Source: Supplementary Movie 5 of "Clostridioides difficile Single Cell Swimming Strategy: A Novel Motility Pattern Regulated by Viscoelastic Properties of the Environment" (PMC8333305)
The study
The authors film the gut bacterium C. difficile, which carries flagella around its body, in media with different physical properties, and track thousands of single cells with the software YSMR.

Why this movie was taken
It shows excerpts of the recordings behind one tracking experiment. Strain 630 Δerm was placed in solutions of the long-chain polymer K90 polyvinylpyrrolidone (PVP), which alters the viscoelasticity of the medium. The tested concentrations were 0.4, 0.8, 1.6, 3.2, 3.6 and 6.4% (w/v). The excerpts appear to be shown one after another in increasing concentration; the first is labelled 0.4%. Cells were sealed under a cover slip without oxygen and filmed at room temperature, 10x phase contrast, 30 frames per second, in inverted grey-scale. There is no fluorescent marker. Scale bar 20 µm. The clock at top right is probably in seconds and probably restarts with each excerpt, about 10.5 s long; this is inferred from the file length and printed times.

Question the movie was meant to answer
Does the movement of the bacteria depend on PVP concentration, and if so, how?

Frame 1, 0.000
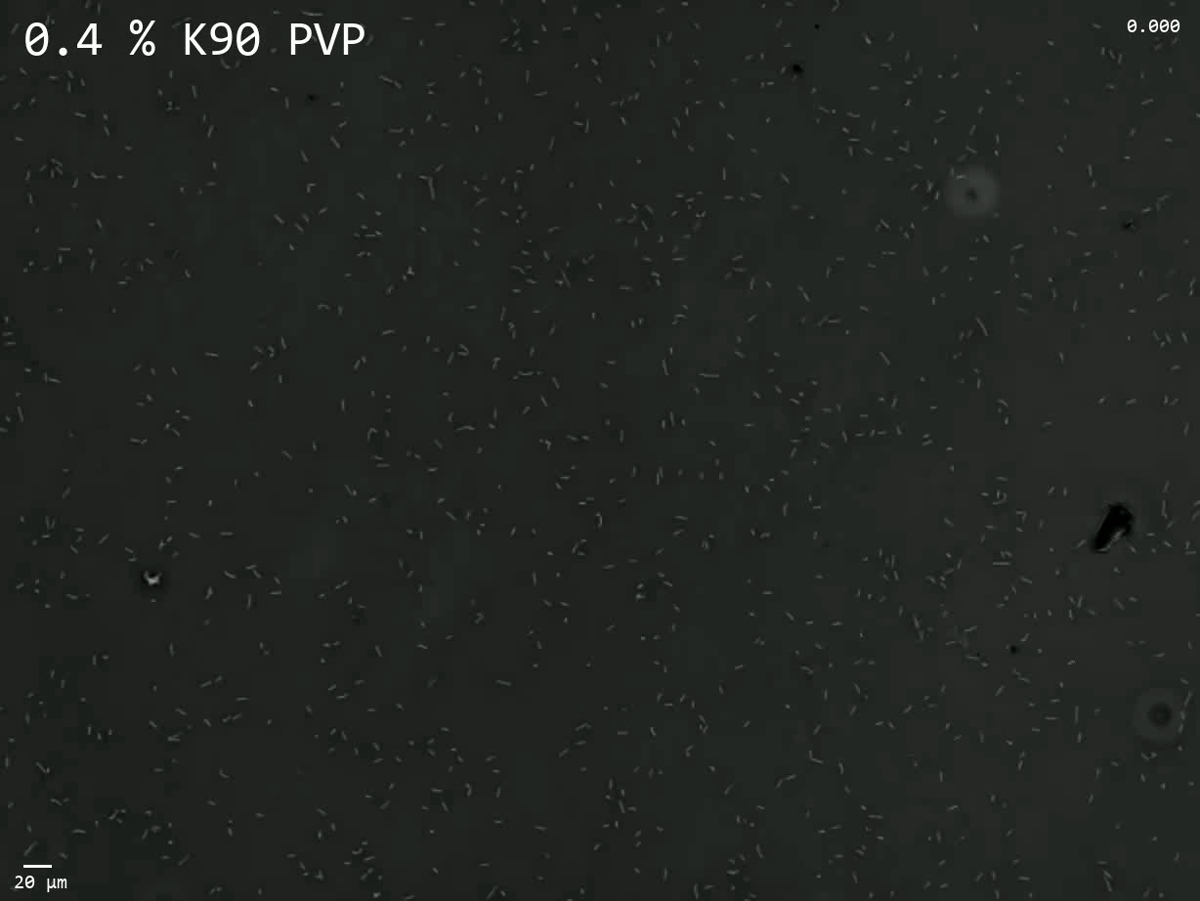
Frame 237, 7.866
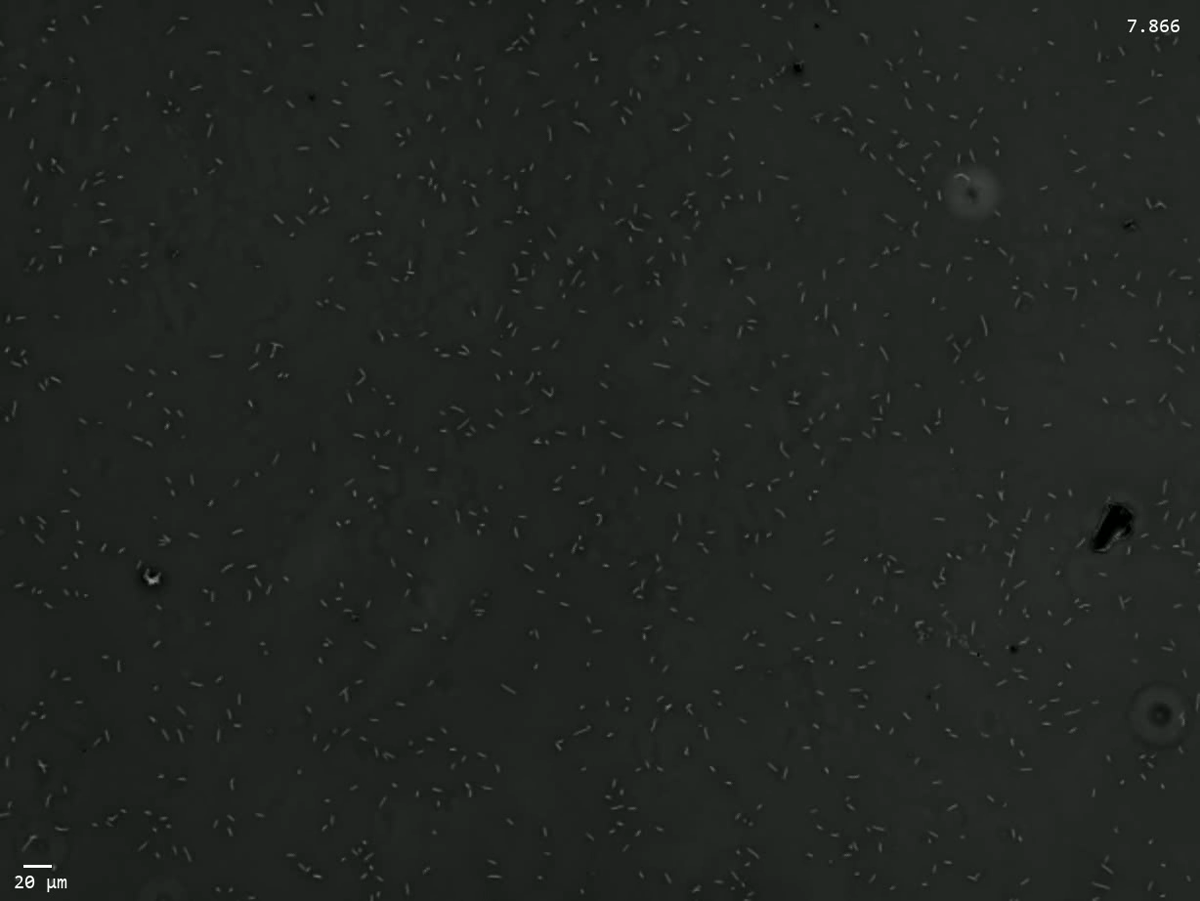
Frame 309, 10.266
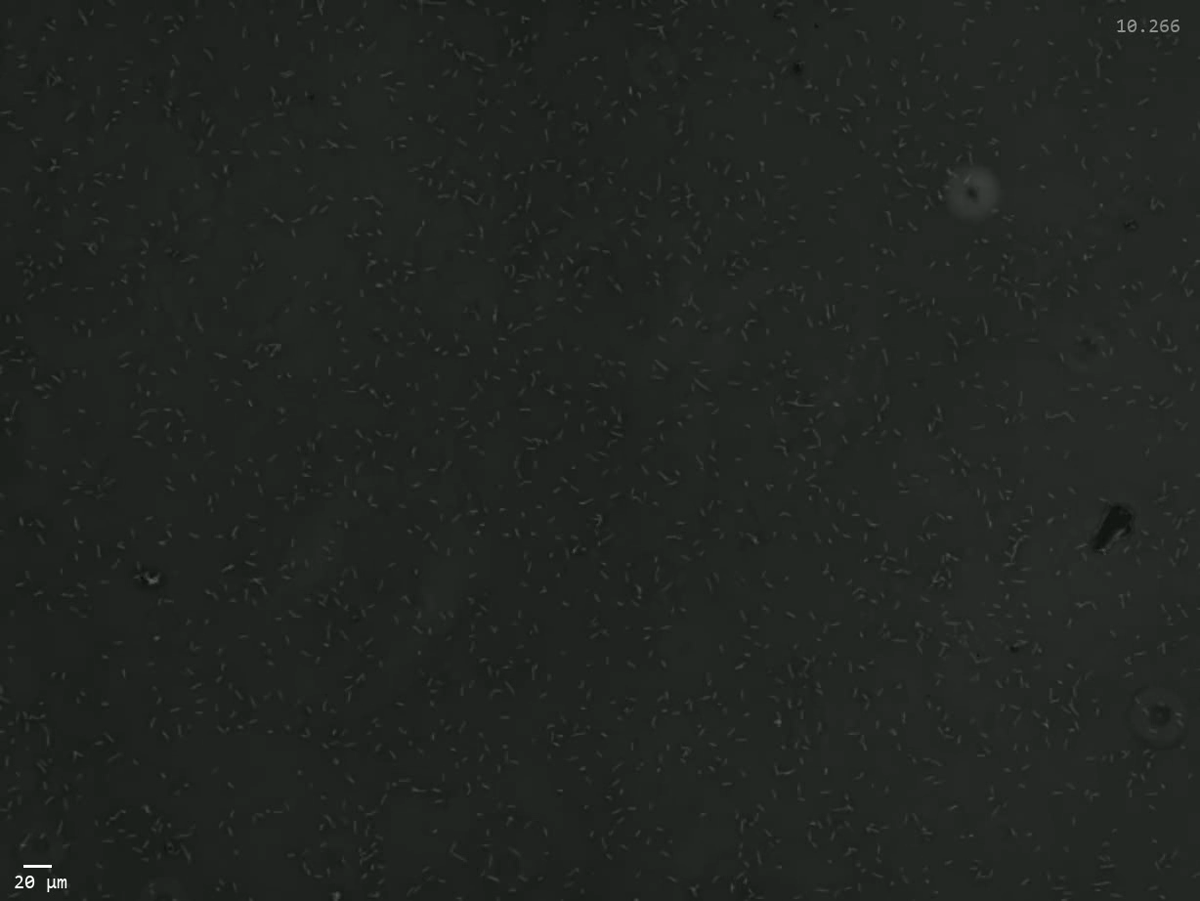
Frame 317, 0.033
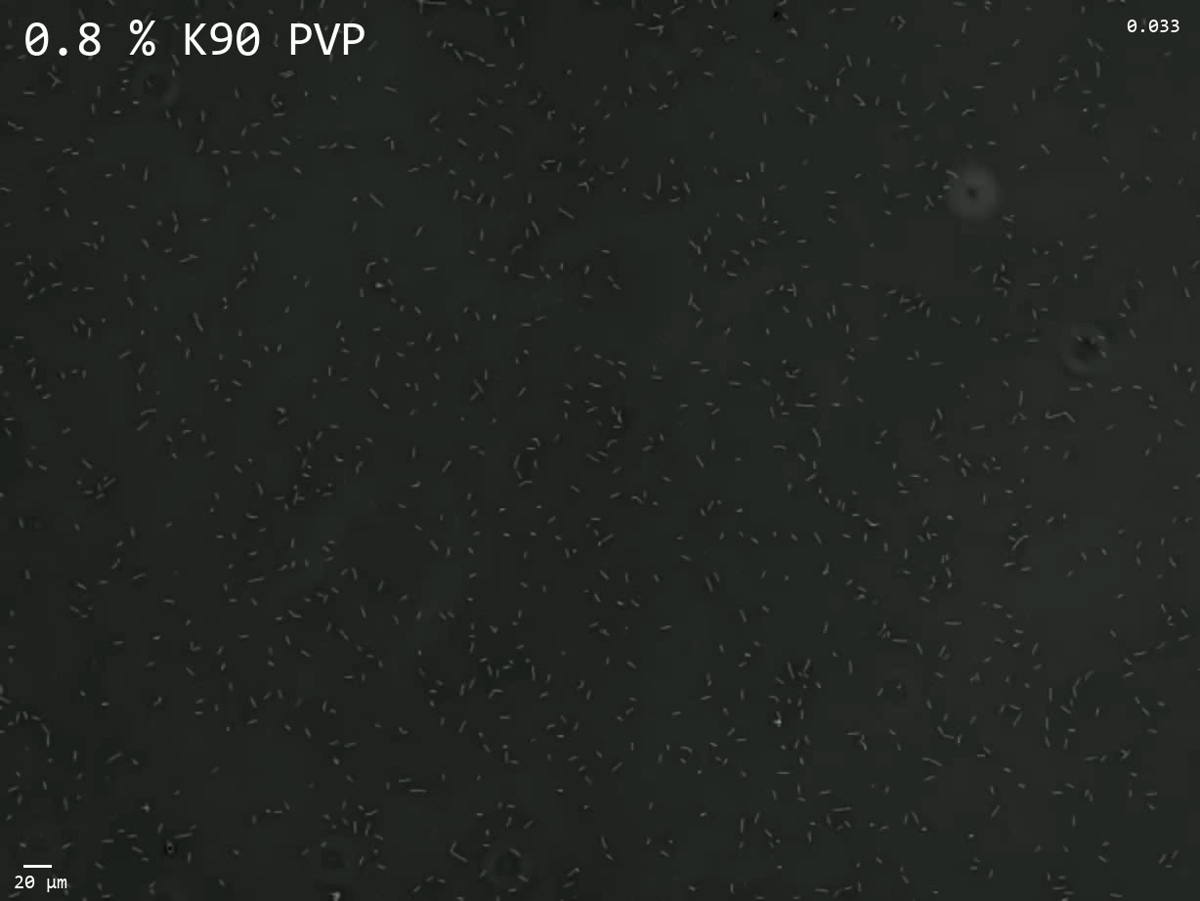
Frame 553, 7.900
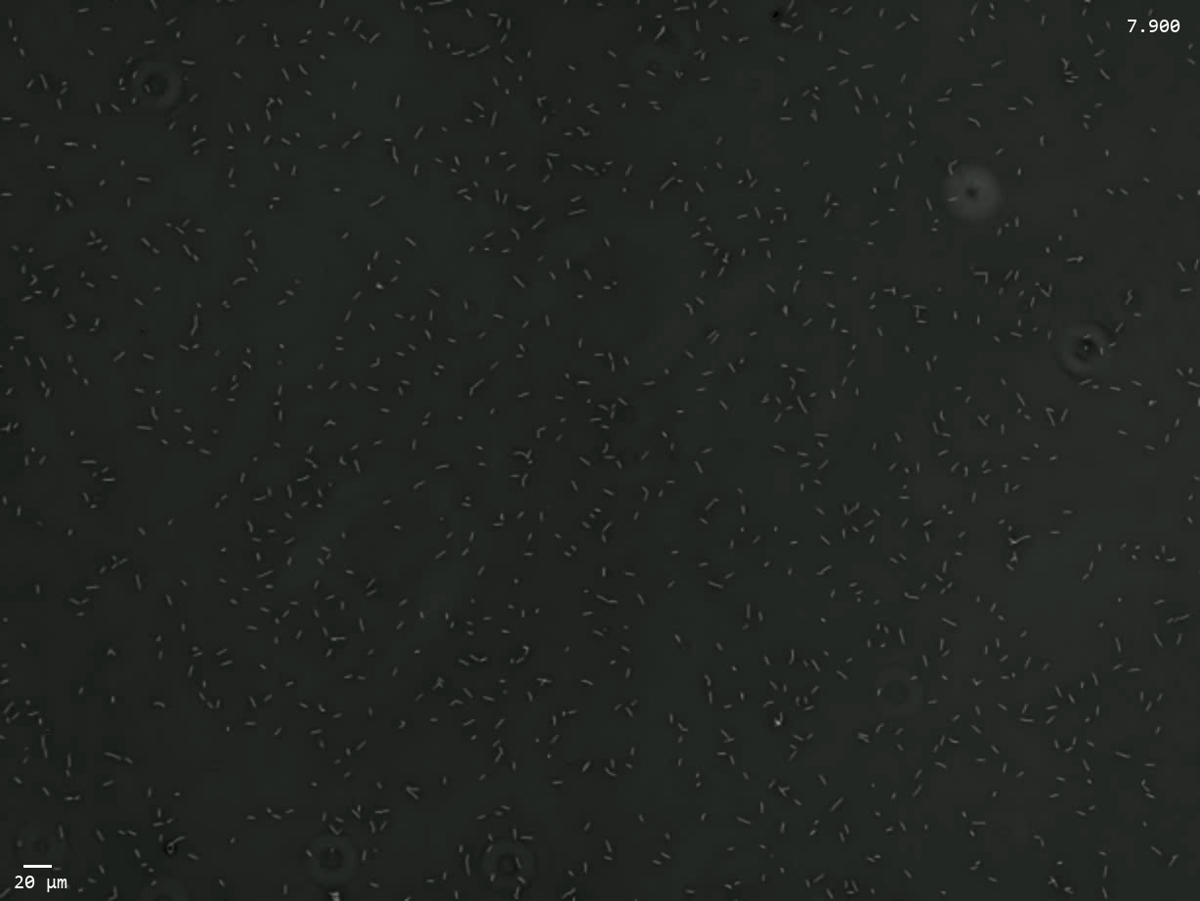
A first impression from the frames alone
The reversal interval roughly doubles with each doubling of polymer while stroke speed hardly changes. Frames and notes: the interval is about 0.3, 0.5 and 1.1 s and the stroke about 2, 4 and 6 µm, at about 8, 7 and 6-7 µm/s. Inference: an interval that follows the medium suggests a mechanical timer, for example drag-limited rearrangement of filaments around the body or load-sensitive motor switching, rather than a fixed internal signalling rhythm. The 0.4% interval is the least certain because the strokes are small.

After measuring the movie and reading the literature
Gut bacteria shuttle rhythmically; thicker polymer slows rhythm
In weak polymer solutions most moving C. difficile cells shuttle back and forth with a fairly regular beat that slows strongly as polymer is added, but the beat does not simply double with each doubling of polymer and stroke speed is not constant.

The cause proposed by the first reader, a mechanical timer, could not be tested: the movies show no motors or filaments, and no rheology or viscosity-matched control is available. The 0.4% interval is also below safe sampling. What can be tested is the timing of reversals at 0.8% PVP and above.

C. difficile has flagella all round its body, yet in thin medium it shuttles without getting anywhere. I followed each cell's velocity along its own axis. In this movie reversals come every 0.53 s at 0.8% and 1.15 s at 1.6%, with strokes of 3.9 and 7.6 µm, close to the reader's numbers. At 0.4% the interval is perhaps 0.2 s.

The shuttling is regular in most moving cells. A dip and rebound in the cell's own velocity autocorrelation occurs in 701 of 819 cells at 0.8% and 333 of 562 at 1.6%, but in 6 of 693 at 3.2%. Random reversal simulated the same way passes in 6-13%. Not all cells are regular: about 30% of those with enough intervals vary by more than 45%.

Over the three PVP series 3,329 of 4,288 motile cells at 0.8-1.6% are rhythmic, against 56 of 1,943 at 3.2%. Mucin behaves similarly in pooled data, with a beat of about 0.3 then 0.8 s that disappears at 20 mg/ml.

The doubling law fails: from 0.8 to 1.6% the interval rises 2.2-, 4.2- and 2.8-fold in the three series. At 0.8%, two preparations differ 2.3-fold (0.23 and 0.53 s), so dose is not the only determinant. Constant stroke speed holds only from 0.8 to 1.6% in this movie; in movie 6 it falls from about 12 to 8 µm/s, and within a stroke cells start fast and slow down. Whether cells conserve time or distance is mixed: faster cells turn sooner at 0.8% but not at 1.6%. Without polymer, and at 1.8%, I found no clear beat.

The paper already says that polymer lengthens runs, lowers turnaround number and probably switching frequency. Figures 1-4 and Supplementary Figures 1-5 give no interval and no regularity, although a repeated burst is visible in some Fig 4B traces. Regular, peaked reversal intervals are known in Vibrio, and load inhibits switching in E. coli, which then adapts; V. cholerae keeps its turning frequency in mucin. What remains new is a counted, polymer-dependent reversal rhythm in a cell with flagella all round. Original 30 Hz recordings, rheology and switching mutants would decide the mechanism.

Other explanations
1) Compression or sampling artefact. For: 0.4 s frame-difference cycle; 7.5 Hz sampling. Against: same code gives 56/1,943 rhythmic cells at 3.2%; simulations behave as expected. Under 3% for 0.8-1.6%; unresolved for 0.4%.
2) Exact doubling law. For: main movie. Against: 0.8 to 1.6% step is x2.2, x4.2, x2.8, and the beat is then lost. About 5%.
3) Cell length or sample state. For: median length rises 5.8 to 6.6 µm across the main series; movie 6 at 0.8% has a slight negative length correlation (rho -0.21; 0.4% -0.40). Against: rho 0.05-0.18 in the other 0.8 and 1.6% excerpts. Sample state clearly contributes; about 10% as main cause.
4) Fixed stroke distance rather than fixed time. Split test with independent strokes: at 0.8% faster cells have shorter intervals (rho -0.32, -0.38), which supports distance in part; at 1.6% intervals are slightly longer (+0.25, +0.19, +0.19), which does not. Faster cells make longer strokes in all 5 (rho 0.42-0.64), against a strict fixed distance. Stroke lengths also agree better across days (2.8-3.9 and 7.6-8.6 µm) than intervals. Mixed; about 20%.
5) Plain viscosity. For: more load. Against: glycerol 0.05-25% did not change jitter in the paper, though no interval is given and viscosities may not match. About 25%.
6) Nutrients or impurities. For: swimming needs nutrients; mucin and PVP may carry others. Against: BHIS constant at 10%; two unrelated polymers agree. About 10%.
7) Elastic recoil or tethering. For: burst then slowing after each turn. Against: strokes near 8 µm with drifting centres. About 10%.

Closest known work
Nearest: PMC8333305 (source, opened): same cells and doses; longer runs and fewer turnarounds with polymer. Left as new: the interval per dose, its steeper-than-proportional rise from 0.8 to 1.6%, and its regularity. PMC4640873 (opened, passages): Vibrio alginolyticus intervals peaked at 0.27/0.37 s, non-Poisson, oscillating correlation; so regularity as such is known, in a polar-flagellated cell; no polymer dependence in the passages read. PMC8478464 (opened, passages): V. cholerae, peaked run durations, turning frequency unchanged in 1.2% mucin, cites a decrease in 2% gastric mucin; polar. It also cites peaked runs in Caulobacter. PMC8440544 (opened, passages): E. coli, sudden load inhibits switching, then adapts; candidate mechanism. PMC10098170 (opened, passages): same lab, nutrients at 3.6% PVP, speed only. PMC4302598 and PMC7326100: abstracts only.

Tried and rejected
Exact doubling and constant stroke speed, as general claims: rejected. Turning-point intervals at 0.4%: quantised at 0.133 s, replaced by simulated-autocorrelation fits, still possibly aliased. Short intervals at 3.2-6.4%: few events and tracking jumps, not used. Fixed time versus fixed distance: first tested with speed and interval from the same strokes, which is biased; repeated with split strokes, result mixed, so my earlier 'time is conserved' reading is withdrawn. Cell length: not supported, except weak negative correlation in the undersampled movie 6 excerpts. Beat without polymer (movie 1): not resolvable. First detection run stopped after the main movie and was rewritten. No polymer-tuned periodic reversal in a peritrichous cell found in 5 searches of titles and abstracts.

